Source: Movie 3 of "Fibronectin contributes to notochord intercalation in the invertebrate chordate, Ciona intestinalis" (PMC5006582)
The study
The authors clone the Ciona fibronectin gene (Fn), study its regulation, and use RNAi and CRISPR-Cas9 restricted to the notochord lineage to test what Fn does in notochord formation.

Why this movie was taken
To follow notochord cells live in an early tailbud embryo with Fn targeted. The embryo was electroporated with U6>FNgRNA6 (guide RNA against Fn), Brac>nls::Cas9::nls (Cas9 in the notochord lineage) and Brac>GFP. Green is GFP in notochord lineage cells, present on both sides of this embryo; red is the membrane dye FM4-64. No control embryo is shown. The caption says optical section, while a general note calls the movies confocal projections. Single panel, with a small overview inset at top right. Seven frames, 10 min apart; the printed clock runs from 0 to 1 h. Scale bar 40 µm. Anterior is probably left, as in the paper's figures.

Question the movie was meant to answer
How do the labelled notochord cells behave and change position relative to their neighbours over this hour when Fn is targeted?

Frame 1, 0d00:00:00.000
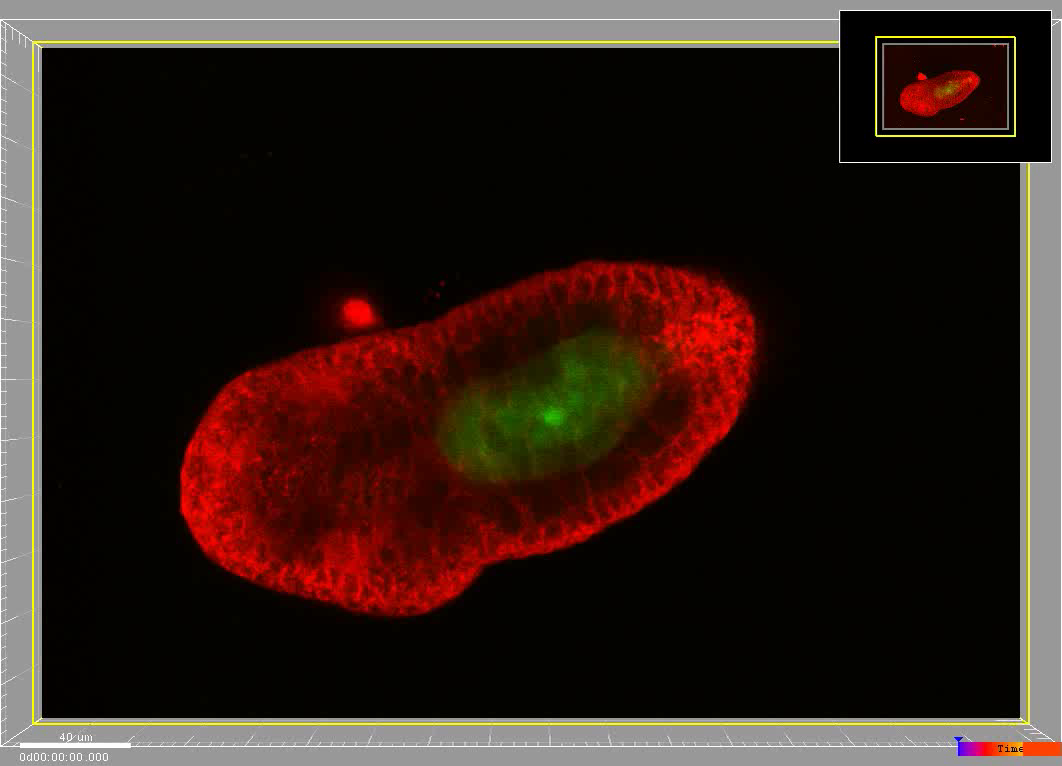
The system is the forming notochord of an early tailbud *Ciona* embryo, the rod that stiffens and lengthens the larval tail. In normal embryos, 40 notochord cells finish dividing early, then exchange neighbours with a mediolateral bias, wedging between one another rather than migrating to the midline (PMC4892338). This mediolateral intercalation turns a broad plate into a single-file column, narrowing and lengthening it together. It depends on polarised protrusions, planar cell polarity and extracellular matrix at the notochord's edges, where intercalating cells come to rest against the boundary. Fibronectin could provide traction or boundary cues there. Cas9 expressed from the Brac promoter tests this by targeting Fn within the lineage, although the frame cannot show how much Fn this embryo has lost.

Here the trunk and short tail bud are already distinct, and an FM4-64-outlined epidermis encloses the embryo. The GFP-positive notochord cells form a compact mass in the tail core, roughly 85 µm long and 40 µm wide, separated from the epidermis by weakly stained deep tissue, probably including muscle. They are not in a single file, so intercalation looks incomplete, but that could be normal at this stage. Deep FM4-64 staining is too faint to trace most notochord borders, and the brighter GFP spot may be one strongly expressing cell or an aggregate.

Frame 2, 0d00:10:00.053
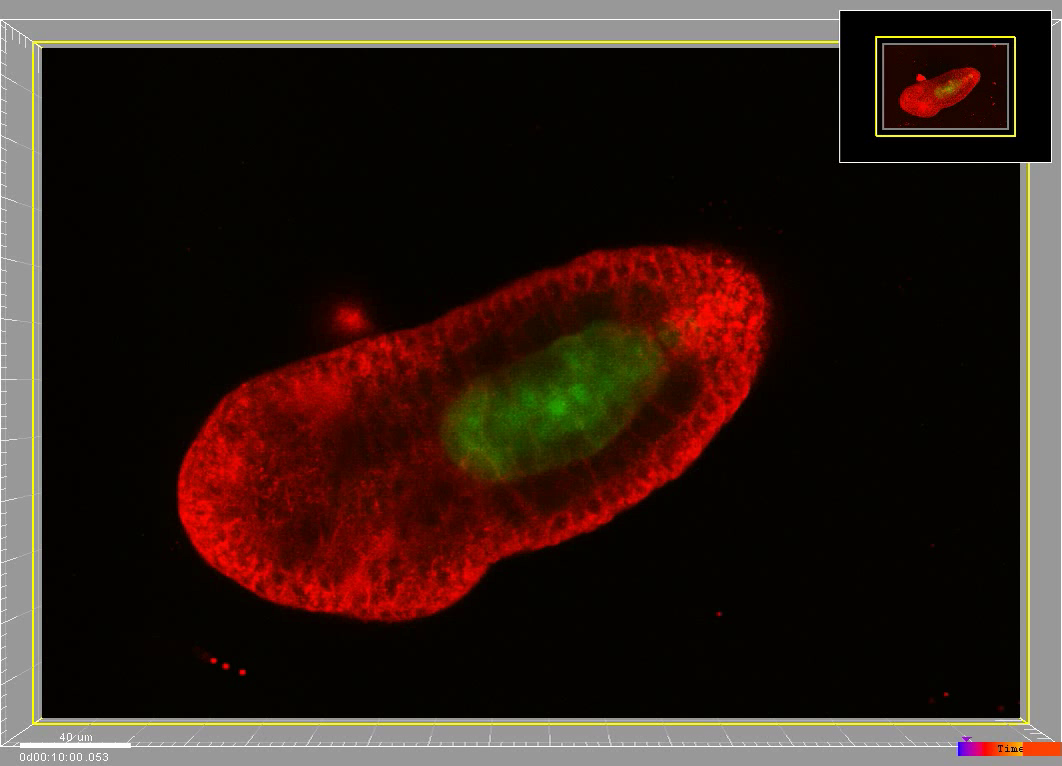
The tail is beginning to extend, while the notochord primordium remains several cells wide. The tail tip advances by about 7-8 µm and the tail looks slightly slimmer, but the GFP-positive mass lengthens by only about 3 µm and stays roughly 40 µm across. Convergence is therefore small or undetectable over these 10 minutes. This could be the slow start of normal intercalation or an effect of targeting Fn; without a control, one interval cannot separate them.

FM4-64 borders now cross parts of the mass, including a curved one near its anterior end, and show distinct cells abutting one another rather than a stack of discs. The earlier bright spot now sits among several brighter patches, so it may mark strongly expressing cells or GFP-rich nuclei. Two small, weakly GFP-positive bodies appear one behind the other beyond the posterior end. They may be posterior notochord cells, but a slight focus shift could have revealed them, so I would not call them migrating cells. Better focus could also explain the sharper borders and stronger GFP.

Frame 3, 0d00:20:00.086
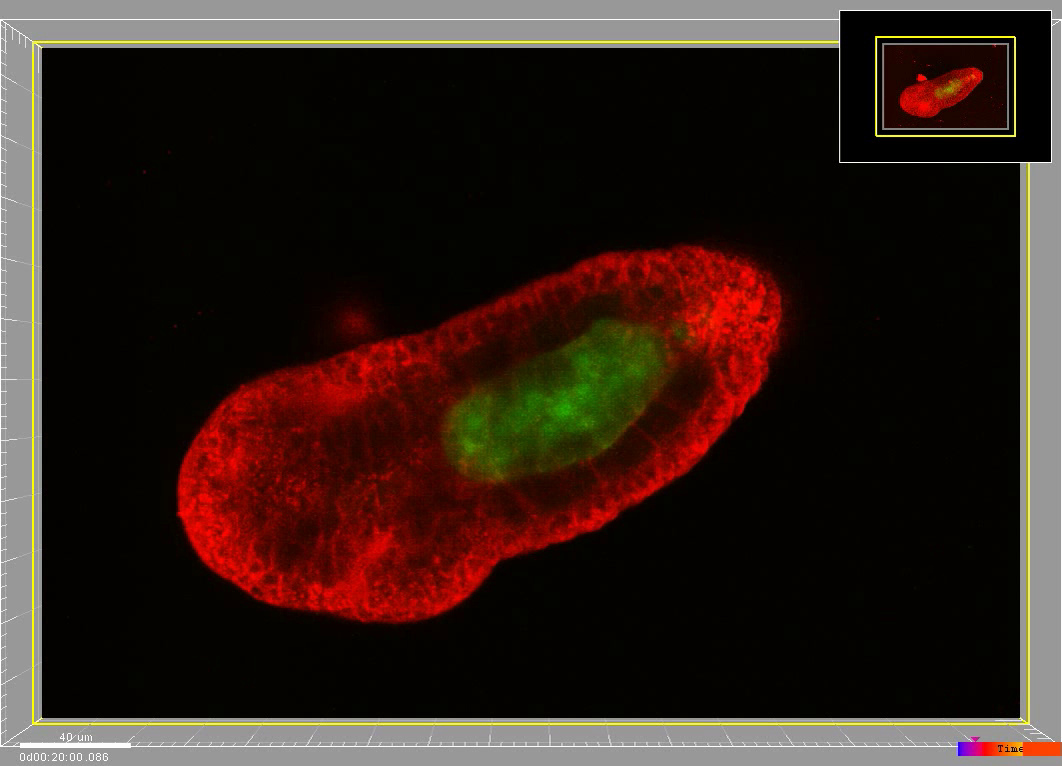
The tail and the notochord primordium inside it are both lengthening slowly, in similar proportion. The tail tip advances another 5-6 µm or so, while the GFP-positive mass, which fills about two thirds of the tail's length, gains about 3 µm, mostly at its posterior end, and stays near 40 µm wide. Because the mass lengthens without narrowing, this extension does not look like convergence; surrounding epidermis and muscle may be contributing. The brighter GFP patches keep roughly the same arrangement, so I see no clear neighbour exchange. Cells could still be sending out protrusions without yet changing places, or shuffling outside this plane. Slow intercalation at this stage and weakened traction from Fn targeting both remain possible.

The two small GFP-positive bodies behind the mass persist, and each shifts about 5 µm toward the tail tip. That makes them more likely to be real structures than a passing focus effect. Because they keep pace with the tip, they are probably being carried by the extending tissue rather than migrating. Along one flank, sharper FM4-64 borders outline large deep cells, probably muscle, abutting a still-smooth notochord edge.

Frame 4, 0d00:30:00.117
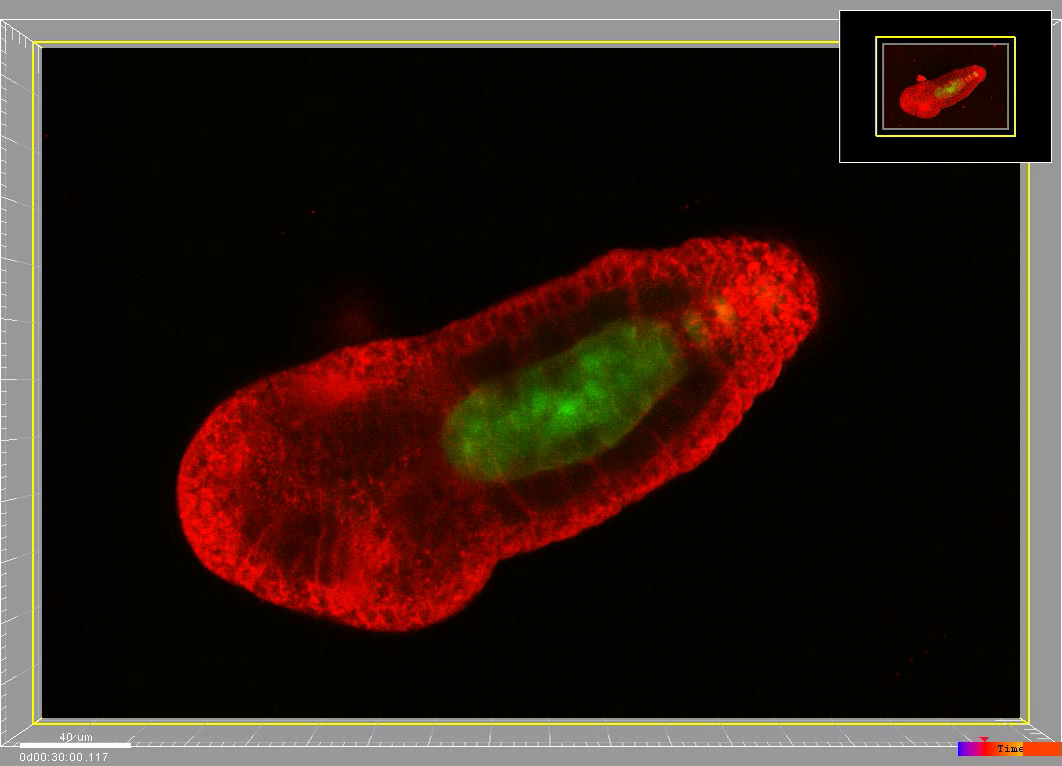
The tail is now lengthening faster than before, and the notochord primordium lags behind it. The tip advances about 14 µm and the tail slims, while the GFP-positive mass gains only about 4 µm at its posterior end and narrows slightly at most. The brighter GFP patches keep their order and spacing, so I see no clear neighbour exchange in this plane. The surrounding tissues are probably driving much of the elongation; transverse FM4-64 borders now mark large, probable muscle cells along both flanks. Some of the tip's advance could come from the tail tilting into focus.

Behind the mass, the two small GFP-positive bodies brighten into short transverse bars and move about 5 and 6 µm tailward, and a third, still faint, becomes visible nearer the tip. The bars now move less than the tip but more than the mass's end, which fits passive stretching between the two. All three may be posterior notochord cells lying apart from the main labelled group, although whether Fn targeting caused that arrangement is unknown.

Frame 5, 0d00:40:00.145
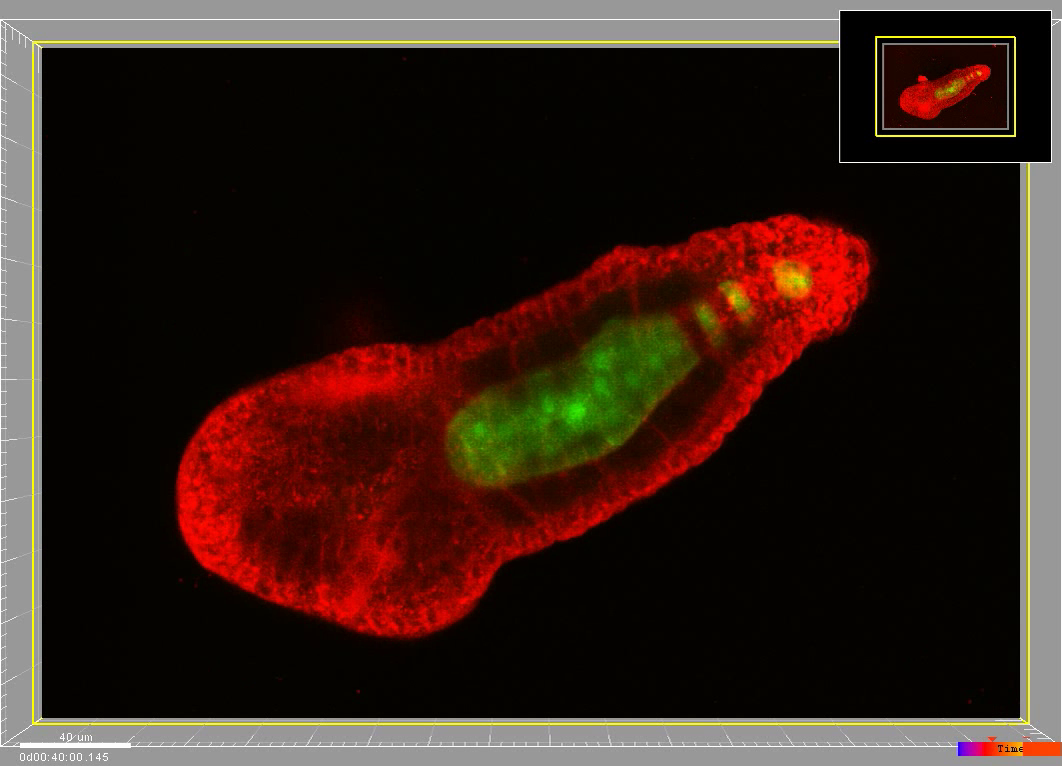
The tail is elongating faster than before, and the posterior of the notochord lineage now looks organised differently from the main mass. The tip advances roughly 20 µm, while the main mass gains only about 4 µm posteriorly. Its posterior end becomes a more angular wedge, but its body remains several cells wide without clear narrowing. The brighter GFP patches broadly keep their order, so neighbour exchange is still not evident in this plane.

Behind the mass, three GFP-positive bodies lie in a row. The first two are short transverse bars about 6-7 µm thick that move about 5-6 µm tailward; the third, faint before, is now distinct nearer the tip and has moved about 11 µm, with the tail perhaps also tilting into focus. Their shape and alignment suggest posterior notochord cells, probably near single file. Unlabelled notochord cells could fill the gaps between them if electroporation was mosaic. The posterior line may therefore be intercalating ahead of the main mass; whether Fn targeting delays the latter is unresolved.

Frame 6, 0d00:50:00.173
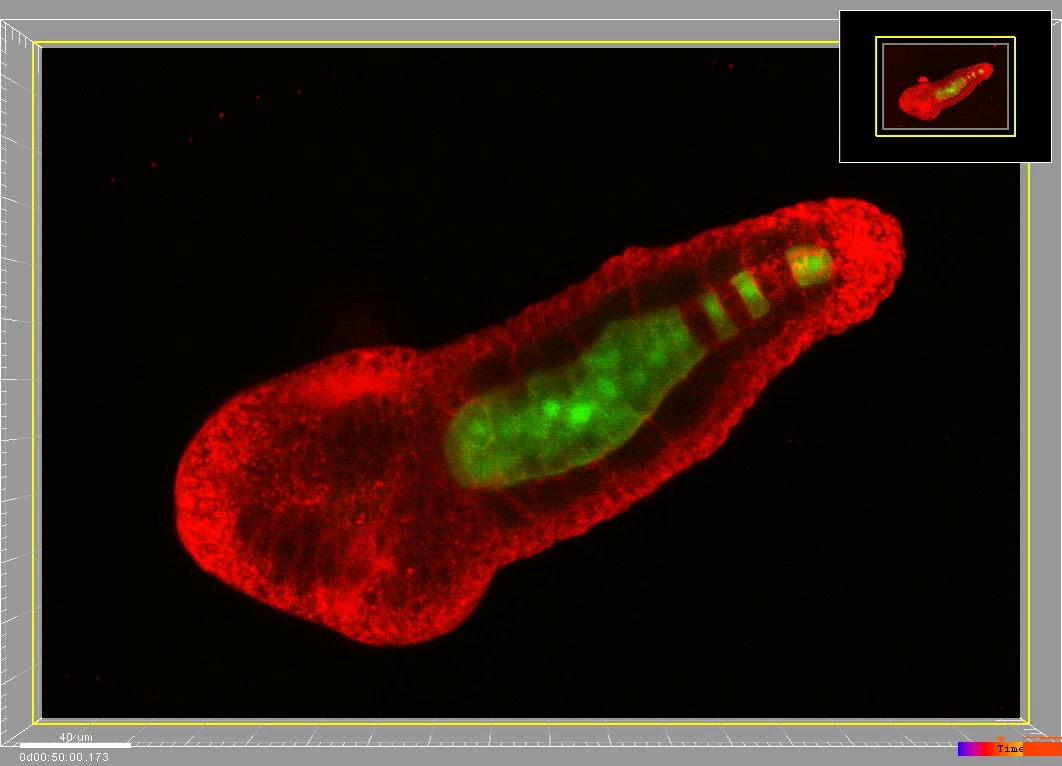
The posterior notochord line is stretching with the tail, while the main notochord mass still shows little convergence. The tail tip advances about 12 µm, the third GFP-positive body about 7 µm, the second about 5-6 µm, the first about 4 µm and the mass's posterior end about 3-4 µm. This graded displacement fits axial stretching better than independent migration.

The first two bodies now appear as flat transverse plates with straight faces, spanning most of the tail core. Dark spaces of similar width lie between them and the mass, supporting unlabelled notochord cells within a mosaic single file. Alternating labelled and unlabelled plates could record earlier intercalation, although that exchange was not seen. The third body is squarer, perhaps a less flattened terminal cell; better focus probably sharpens all three.

The mass keeps its width and patch order, while its tapered end stays several cells wide. Whether Fn targeting impedes intercalation there, or the posterior normally leads, remains unresolved.

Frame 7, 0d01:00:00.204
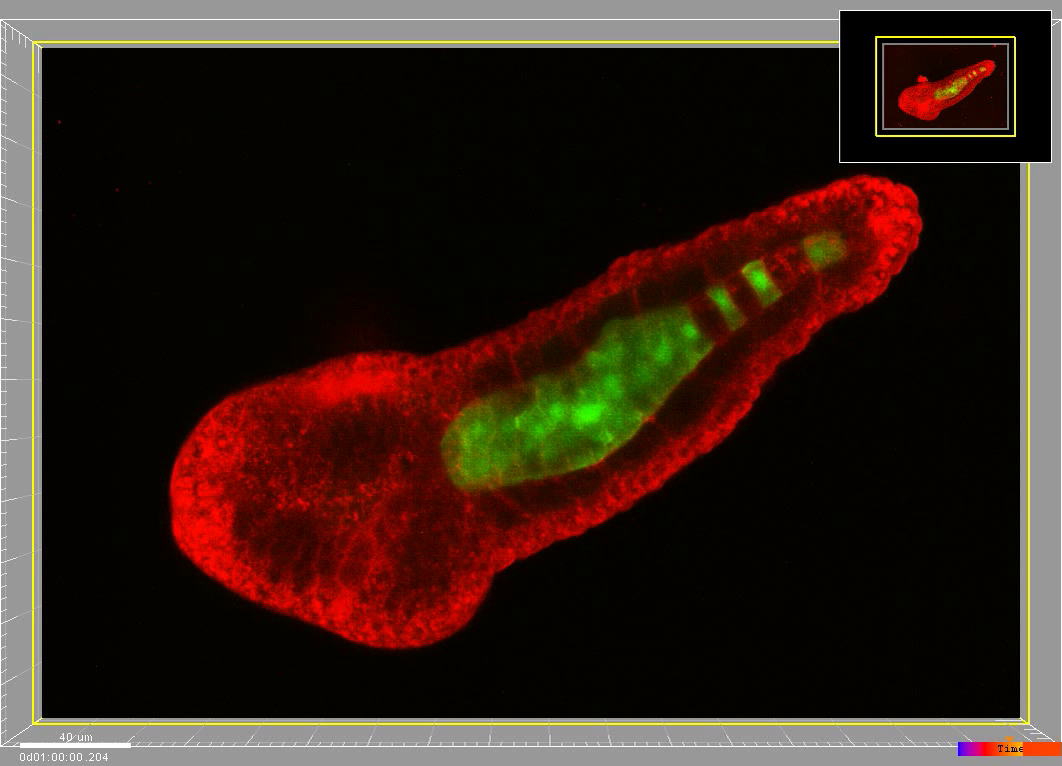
The tail is still stretching the posterior notochord file, while the main mass ends the hour largely unconverged. The tip advances about 10 µm, the third, second and first GFP-positive cells about 7, 5 and 4 µm, and the mass's end 3-4 µm. The row keeps its order with slightly wider gaps, so it is being drawn out rather than exchanging neighbours. FM4-64 closes off the first gaps as cell-sized compartments, supporting unlabelled cells there. The terminal cell's dimming is probably a focus shift.

Over the hour the mass lengthened by about 24 µm, nearly 30%, while the tip advanced about 70 µm. Apart from slight narrowing at mid-length it stayed nearly as broad. Its main patches broadly kept their order and spread apart with the mass, so I see stretching but no clear intercalation in this plane.

This fits impaired intercalation after Fn targeting. The labelled plates, which probably also carry Cas9, show that targeting need not stop a cell from joining the file. Unlabelled neighbours could supply secreted Fn, or posterior cells may need less: in *prickle* mutants, some posterior notochord cells intercalate although the rest fail (PMC4892338). Incomplete editing, normal regional timing and electroporation toxicity remain alternatives without a control.

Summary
In normal *Ciona* embryos, notochord cells intercalate into a single file, lengthening the rod as it narrows. Here Cas9 targeted Fn in that lineage. At 0 min the GFP-positive primordium was a compact mass several cells wide, roughly 85 µm long and 40 µm across. Over the first 20 min the tail tip advanced about 12 µm and the mass lengthened by about 6 µm. From 20 to 50 min the tail extended faster and slimmed, and its tip had moved roughly 70 µm by 60 min, perhaps partly by tilting into focus. The mass gained about 24 µm, nearly 30%, yet stayed nearly as broad, so surrounding tissues and the posterior tail probably contributed much of the extension. Two faint labelled posterior cells were visible from 10 min, and a third from 30 min. By 50 min two were flat plates in a probable single file, with a squarer cell nearer the tip. The file then stretched with the tail.

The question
Labelled cells in the main mass largely stay together: the bright patches broadly keep their order from 20 to 60 min and spread apart with the mass, with no clear exchange of neighbours, and the mass is still several cells wide at 60 min. The posterior labelled cells also keep their order (10–60 min), while dark gaps between them, probably unlabelled notochord cells, widen slightly. They are carried tailward by stretching, and the exchange that would have placed them in file was not seen.

The movie answers the question partly. It describes behaviour in one plane, with few traceable borders, and brief jostling could fall between frames 10 min apart. Normal intercalation continues until the end of the early tailbud stage (PMC2966392). The tail, measured from the front of the notochord, grows from about 125 to 195 µm, past the 160 µm reported for one early tailbud embryo (PMC1934933), so the broad mass looks late. Failed intercalation after Fn targeting is consistent with this, but one embryo without a control cannot establish it. In another embryo of the study, in a possibly different plane, the labelled notochord narrows from about 40 to 28 µm in an hour.

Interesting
1. The mass is almost wholly labelled, whereas the posterior file alternates labelled and apparently unlabelled cells (40–60 min). Untargeted neighbours may supply secreted Fn, or the file may be the secondary notochord lineage, with different needs or timing; some posterior cells also intercalate in *prickle* mutants (PMC4892338). Mosaicism is fairly likely; rescue is a guess. Test with a second, unedited notochord marker, Fn staining and lineage-restricted Cas9.

2. The mass lengthens in this plane without matching narrowing: its outlined area grows by about a fifth, while its mean width falls by under a tenth. It may be thinning in depth, or focus may reveal more of it. I am unsure. Full z-stacks with volume and cell tracking would distinguish these.

3. The tail around the mass slims from about 95 to 78 µm over the hour, although the mass inside hardly narrows. The flanking muscle and epidermis therefore thin in this plane. In normal embryos muscle cells lengthen without changing places (PMC1934933), so they may be stretching the mass passively. The slimming is clear, its cause is not. Laser cuts in each tissue, alongside Cas9 controls with a neutral guide RNA, could test this.

